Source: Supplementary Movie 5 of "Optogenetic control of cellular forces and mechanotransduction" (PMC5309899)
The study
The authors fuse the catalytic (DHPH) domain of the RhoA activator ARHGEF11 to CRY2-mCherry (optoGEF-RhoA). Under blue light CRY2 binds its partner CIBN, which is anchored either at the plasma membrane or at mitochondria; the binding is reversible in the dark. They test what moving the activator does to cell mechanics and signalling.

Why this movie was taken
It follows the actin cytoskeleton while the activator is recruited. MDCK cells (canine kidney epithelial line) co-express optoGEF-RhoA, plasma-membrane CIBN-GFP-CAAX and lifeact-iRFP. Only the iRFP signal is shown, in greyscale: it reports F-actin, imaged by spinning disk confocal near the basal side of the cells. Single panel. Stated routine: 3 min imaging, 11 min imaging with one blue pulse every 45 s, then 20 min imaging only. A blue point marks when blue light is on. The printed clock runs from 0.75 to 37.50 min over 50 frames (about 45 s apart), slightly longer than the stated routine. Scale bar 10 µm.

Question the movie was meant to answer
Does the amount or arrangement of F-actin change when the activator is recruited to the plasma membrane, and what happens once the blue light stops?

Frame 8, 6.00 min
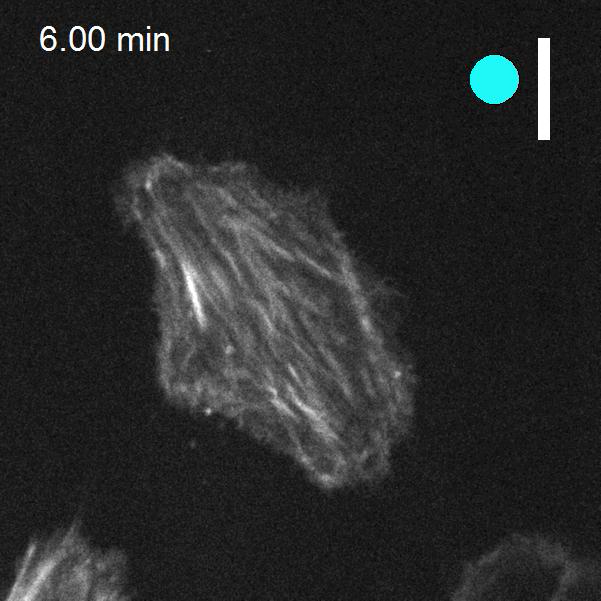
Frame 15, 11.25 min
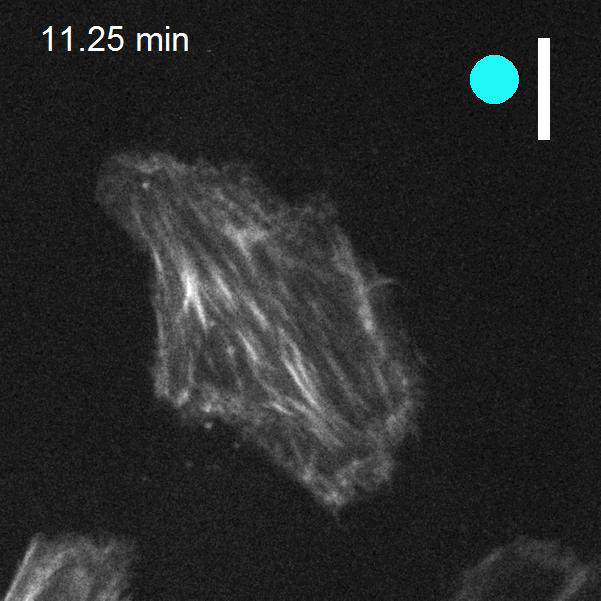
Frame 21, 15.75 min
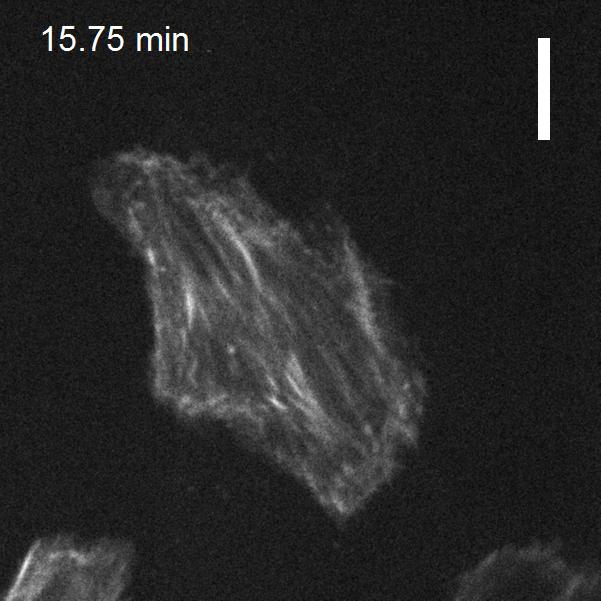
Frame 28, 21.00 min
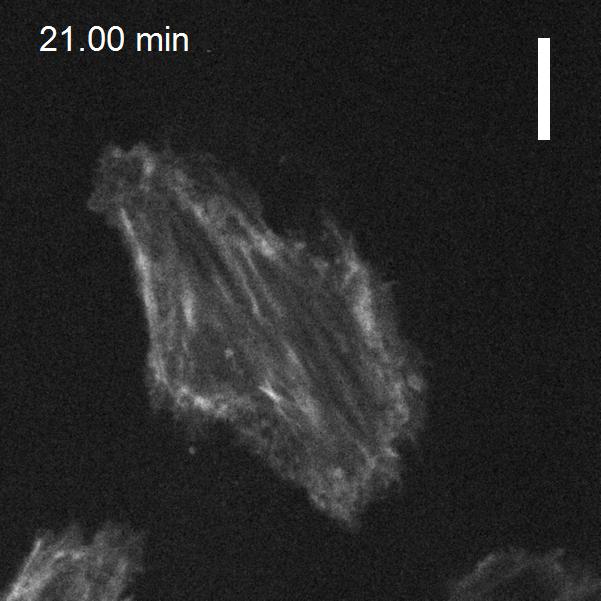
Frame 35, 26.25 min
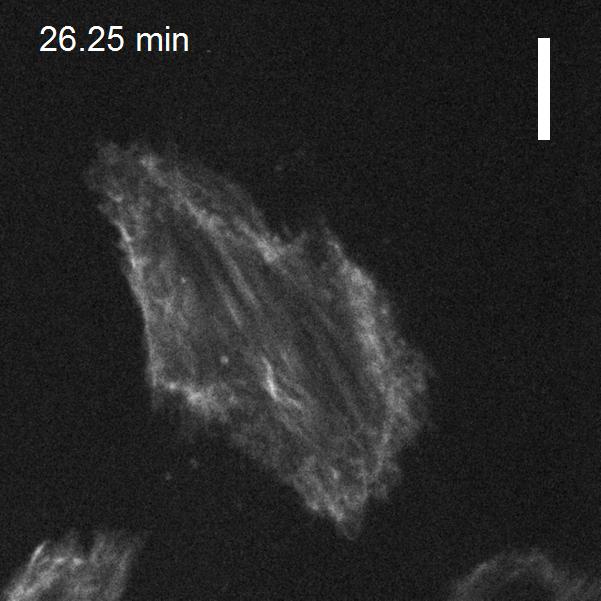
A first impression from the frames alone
Light-induced stress fibres begin to fail while blue pulses continue, and the dark adds no obvious break in the decline. Seen: the left bundle and long central bundles fade from about 12 min, with the light marker still shown until 15.00 min; loss continues at a similar pace in the dark while margins keep signal. Inference: the response may be pulse-like, limited by RhoA GAPs, loss of recruitable activator, or tension-driven disassembly, so activator position and actin output separate in time. This matters for the tool because falling F-actin after light need not be dark reversal. Focal drift remains possible.

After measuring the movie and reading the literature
Light-built stress fibres fade before light stops
In the one cell measured, actin at the cell base brightens within two minutes of light-driven RhoA activation and then fades while light pulses continue; the source paper already plots the same shape as a mean of 23 cells but does not discuss it.

Recruiting a RhoA activator to the membrane of this one MDCK cell makes basal actin brighten within one or two frames. Does it fade while light is still being delivered? In part. The left bundle reaches 1.75 times baseline at 6.75 min and is at 1.19 by the last lit frame. The central window has lost 62% of its gain, and 9 of 9 windows fall during the light. The lower central bundle, which the reader also named, does not: it neither brightens nor fades in the light and falls only in the dark. The fade starts earlier than reported because the bundle was clipped at white.

The interior mean passes through light-off without a change of slope. This evidence is mixed. The left bundle rebounds briefly after light-off, and 8 of 9 windows have a steeper fitted slope in the dark. CRY2 release takes minutes, so an abrupt break is not expected and dark reversal is not excluded. The population curve also drops a few minutes after light-off.

Bleaching is small, since summed signal ends at baseline. Texture is stable through frame 35 but drifts later, and margins and one of two neighbours dim at light-on, so a focal contribution is open. Spreading matters: area grows 9% from 6 to 15 min while summed signal falls only 4%, so part of the mean loss is dilution.

The cause is untested: activator, RhoA-GTP, myosin and depth were not recorded in lifeact cells. The off-rate in Movie 1, YAP under the same pulses and traction under denser pulses make loss of recruitment less likely. The RhoA sensor is flat over 5 min of light, which gives no support to RhoA-level adaptation. Redistribution or downstream feedback remains my preference, at even odds. RhoGAP and rupture ideas cannot be judged.

The observation is not new. Fig. 3b plots it for 23 cells: peak near 1.5 min and about half the gain lost before light stops, uncommented in the text read. Outside the paper, Kamps 2020 reports an overshoot of Rho activity under maintained GEF targeting, while Oakes 2017 reports actin dissipating when local light stops. What remains is a question: whether basal F-actin adapts while force does not, which needs both in the same cell.

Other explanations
1. Loss of recruitable activator during pulses. For: never imaged for 11 min here. Against: Movie 1 off-rate, YAP and traction. 0.15.
2. Focus or cell-height change. For: single plane, no z-stack; margins and left neighbour dim 20-25% within minutes of light-on; fine/coarse texture ratio drifts up to 0.366 late. Against: ratio stays 0.31-0.34 through frame 35; the right neighbour does not dim; Fig. 3b averages 23 cells. 0.15 as main cause.
3. iRFP bleaching. For: no bleaching correction is stated for lifeact. Against: summed signal flat before light, 1.02 at the end; Movie 6 recovers. 0.05.
4. Spreading/dilution: explains much of the whole-cell mean loss, not the left bundle. Contributor.
5. Tension-driven rupture: no snapping seen at 45 s sampling, which could miss it. 0.1.
6. RhoGAP versus myosin feedback: cannot be told apart here; neither tested.

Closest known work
PMC5309899 (source, opened): Fig. 3b is the same result as a population mean, unremarked.
PMC7710677 Kamps 2020 (opened, passages), nearest outside paper: acute GEF targeting to the U2OS membrane gives a Rho response that peaks quickly then decays to a lower level, attributed to fast positive and delayed myosin-mediated negative feedback. Same: overshoot under maintained GEF targeting. Differs: Rho sensor, not F-actin; chemo-optogenetic tool.
PMC5477492 Oakes 2017 (opened), contrast: local LARG recruitment in 3T3; actin and myosin rise during 15 min light and dissipate as soon as light stops; no de novo fibres.
PMC9989885 (opened, passages): transient CRY2-CIBN ARHGEF activation, force returns to baseline; no lifeact time course found by keyword.
PMC10393062 (opened, passages): OptoP63 gives reversible stress fibres and contraction; no in-light fade in passages read.
Left as new: nothing in the observation; only the untested F-actin/force comparison.

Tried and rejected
A bright punctum as focus reference failed (track jumped), so focus rests on texture ratio only. A kymograph across fibres was too noisy to use. Neighbour cells rejected as bleaching controls: same field, may respond to light. Correction to my first report: the vinculin movie opened is Movie 7 (s8.avi), opened but not measured; Movie 8 was not opened. Movie 3 was viewed, not measured. Searches (a check and 29 included) gave no other paper on this exact F-actin fade.

